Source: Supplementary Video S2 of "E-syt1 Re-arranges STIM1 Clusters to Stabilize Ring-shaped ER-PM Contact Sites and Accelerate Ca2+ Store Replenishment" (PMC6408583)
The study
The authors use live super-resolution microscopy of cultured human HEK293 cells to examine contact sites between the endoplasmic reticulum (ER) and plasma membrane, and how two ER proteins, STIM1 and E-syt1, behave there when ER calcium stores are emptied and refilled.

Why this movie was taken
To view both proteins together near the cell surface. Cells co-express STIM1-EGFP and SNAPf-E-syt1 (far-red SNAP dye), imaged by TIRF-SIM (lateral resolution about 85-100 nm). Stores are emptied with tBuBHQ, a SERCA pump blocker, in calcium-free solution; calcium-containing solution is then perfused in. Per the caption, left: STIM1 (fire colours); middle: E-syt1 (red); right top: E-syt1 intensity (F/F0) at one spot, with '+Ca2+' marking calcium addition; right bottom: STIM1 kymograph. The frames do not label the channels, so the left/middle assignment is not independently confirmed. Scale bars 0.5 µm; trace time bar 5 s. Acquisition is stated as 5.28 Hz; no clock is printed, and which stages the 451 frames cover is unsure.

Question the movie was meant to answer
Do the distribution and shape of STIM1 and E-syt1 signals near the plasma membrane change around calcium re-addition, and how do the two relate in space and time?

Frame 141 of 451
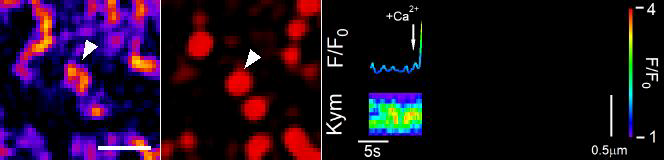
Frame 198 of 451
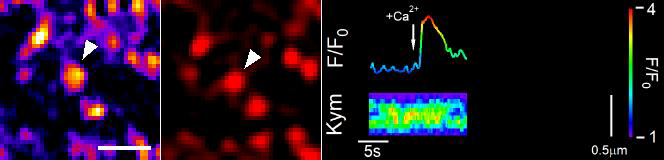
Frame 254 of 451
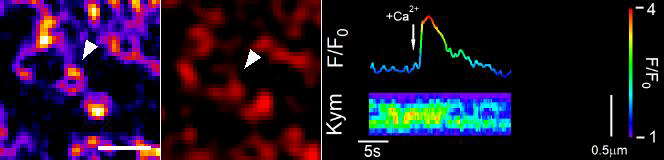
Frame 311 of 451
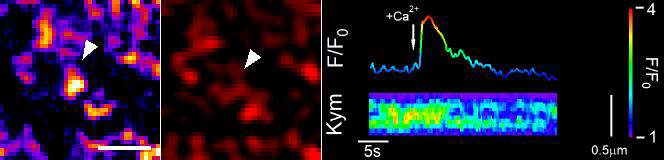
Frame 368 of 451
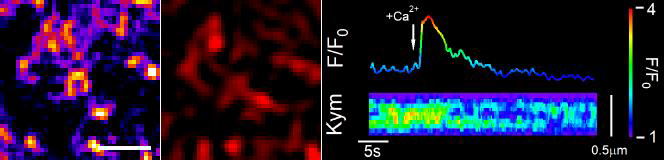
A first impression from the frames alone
Between contacts, STIM1 strands appear just as E-syt1 disappears, and the STIM1 strands stay. Frames: this area is mostly dark for STIM1 until frame 129. By 141-155 it fills with fine STIM1 strands, while E-syt1 between contacts fades. E-syt1 strands return by about 232-254, but the STIM1 mesh remains to the end. The zone around and to the right of the central contacts stays dark for STIM1. Inference: if ER had simply moved closer to the membrane in the TIRF field, both ER proteins should have brightened between contacts. Opposite changes instead suggest that E-syt1 is drawn into puncta while some STIM1 spills out of breaking patches into nearby tubules. The long-lived mesh would mean that a fraction of STIM1 leaves clusters even though SERCA is blocked.

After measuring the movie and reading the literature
STIM1 mesh appears as E-syt1 gathers into spots
In one zone of one cell, about when calcium returns, a faint mesh of the ER protein STIM1 lights up as E-syt1 fades there, but the movie cannot tell whether STIM1 leaked out of its patches or the ER itself was rearranged.

The test that would decide the cause, a general ER marker in the same cell, does not exist here, and the one other movie with both proteins (S5) does not repeat the finding (0 of 1). What follows is one zone in one cell.

When calcium is returned to a store-depleted cell, E-syt1 gathers against the plasma membrane and STIM1 contacts reshape. The first reader noticed that between two upper STIM1 patches a faint STIM1 mesh lights up as E-syt1 fades.

That is in the pixels. In the zone's previously dark part STIM1 triples from 11 to 36 units while E-syt1 falls from 18.5 to 7. Comparison windows light 0.5-3.1% of dark pixels; the event lights 8.8%, mostly in this zone. The image does not shift. STIM1 patch loss, mesh gain, E-syt1 punctum formation and strand loss all jump at frame 139; the mesh reaches half-height a frame or two later, but smoothing makes that order unsafe. E-syt1 is back by frames 181-210. The lit area stays, yet its strands turn over completely, as moving ER would.

The pattern is narrower than the reader wrote. Across the whole field, E-syt1 did not fall in the newly STIM1-lit pixels, and STIM1 between contacts as a whole did not rise. The opposite change is a property of this zone's average.

The interpretation is partly supported. E-syt1 being drawn into puncta fits. STIM1 spilling from patches fits the timing, but the STIM1 frame mean is nearly constant, as if rescaled, so losses matching gains prove little. New strands do not lie where E-syt1 strands had been, which argues against simple filling of visible tubules. In another cell KDEL forms a mesh between contacts after calcium, but E-syt1 rose with it and that ER was already restless. ER rearrangement is a live alternative, not a demonstrated one.

One premise is wrong: Methods state that tBuBHQ was washed out before this imaging. Store refilling is then an ordinary route to STIM1 declustering, though one second is fast; calcium-calmodulin is another.

The paper does not discuss the mesh, but its Fig. 3a shows STIM1 strands without E-syt1 after calcium. Junction growth while STIM1 puncta dissipate is published on slower scales. Only the time course in one zone is left as new.

My reading: one fast cortical ER reorganisation. Seen: the coincident changes. Untested: cause, and whether protein or membrane moved.

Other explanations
1. STIM1 release into existing tubules with ER fixed (the reader's idea), about 20%. For: upper patches lose 73,000 displayed units and the mesh gains 53,000, starting together. Against: frame mean looks normalised, so the balance is partly forced; bottom patches also lose 49,000, so the sum does not assign the source; strands do not match earlier E-syt1 strands. The premise that SERCA is blocked is wrong: Methods say tBuBHQ was washed out before this imaging, and the Fig. S5 legend gives about 3 minutes of washout to restore SERCA for the whole-cell ER calcium runs. Store refilling or calcium-calmodulin could both decluster STIM1; neither is tested here.
2. Plain approach of ER to the membrane carrying both proteins, about 15%. Against: E-syt1 falls by more than half in the zone. For: in newly lit pixels field-wide E-syt1 does not fall, and both rise together in S3-S5.
3. Reconstruction or display effect, about 15%. Bright E-syt1 puncta may suppress dim strands in SIM processing or scaling; the far-red channel has lower resolution. It would explain the E-syt1 fading but not easily a structured STIM1 mesh. A weak residual E-syt1 match to the mesh (r 0.29, p about 0.05) leaves open that E-syt1 there is dim and not absent. No raw data to test it.

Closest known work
Nearest: PMC6408583 (source, opened): same proteins and step; Fig. 3a shows the pattern but does not describe or measure it. What is left as new is only the time course in one zone: mesh and E-syt1 loss within a few frames, E-syt1 back by frames 181-210, lit area lasting while strands turn over.
PMC5069484 (opened in passages): calcium entry extends ER-plasma membrane junctions while STIM1 puncta dissipate within 20 min; same parting of contact area from STIM1 puncta, but thapsigargin, mast cells, minutes, no E-syt1, no strands.
PMC5648805 (opened in passages): calcium-calmodulin breaks STIM1-Orai1 complexes and STIM1 oligomers; a SERCA-independent route, no cortical mesh, influx measured at 5 min.
PMC7468131 (opened in passages): E-Syt1 needs raised cytosolic calcium to bind the plasma membrane and partly shares contacts with STIM1; no opposite change described in the passages read.
PMC4406124 (abstract opening only): STIM1 expands cortical ER sheets on depletion; the opposite phase.
PMC3716012 was tried and is not in the open collection.

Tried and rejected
Drift or focus jump as sole cause: shift 0.2 pixel or less, and right and left dark zones stay dark. Repeated frames: none. Noise: pre-event null windows and split-window correlation. STIM1 conservation as proof of transfer: rejected, frame mean nearly constant. Order of events: a 1-2 frame mesh lag is measured but not trusted. Permanent strands: rejected by turnover. S4 and S3 as proof of ER arrival: rejected, because pre-calcium turnover is nearly as high. Absolute seconds: not settled; the panel time bar implies about 7 frames per second by eye, not the stated 5.28 Hz. A cut at frames 138-139 cannot be excluded: frame-to-frame change spikes there in both channels. Video S1 was not opened because its caption describes a 3D rendering after tBuBHQ only.

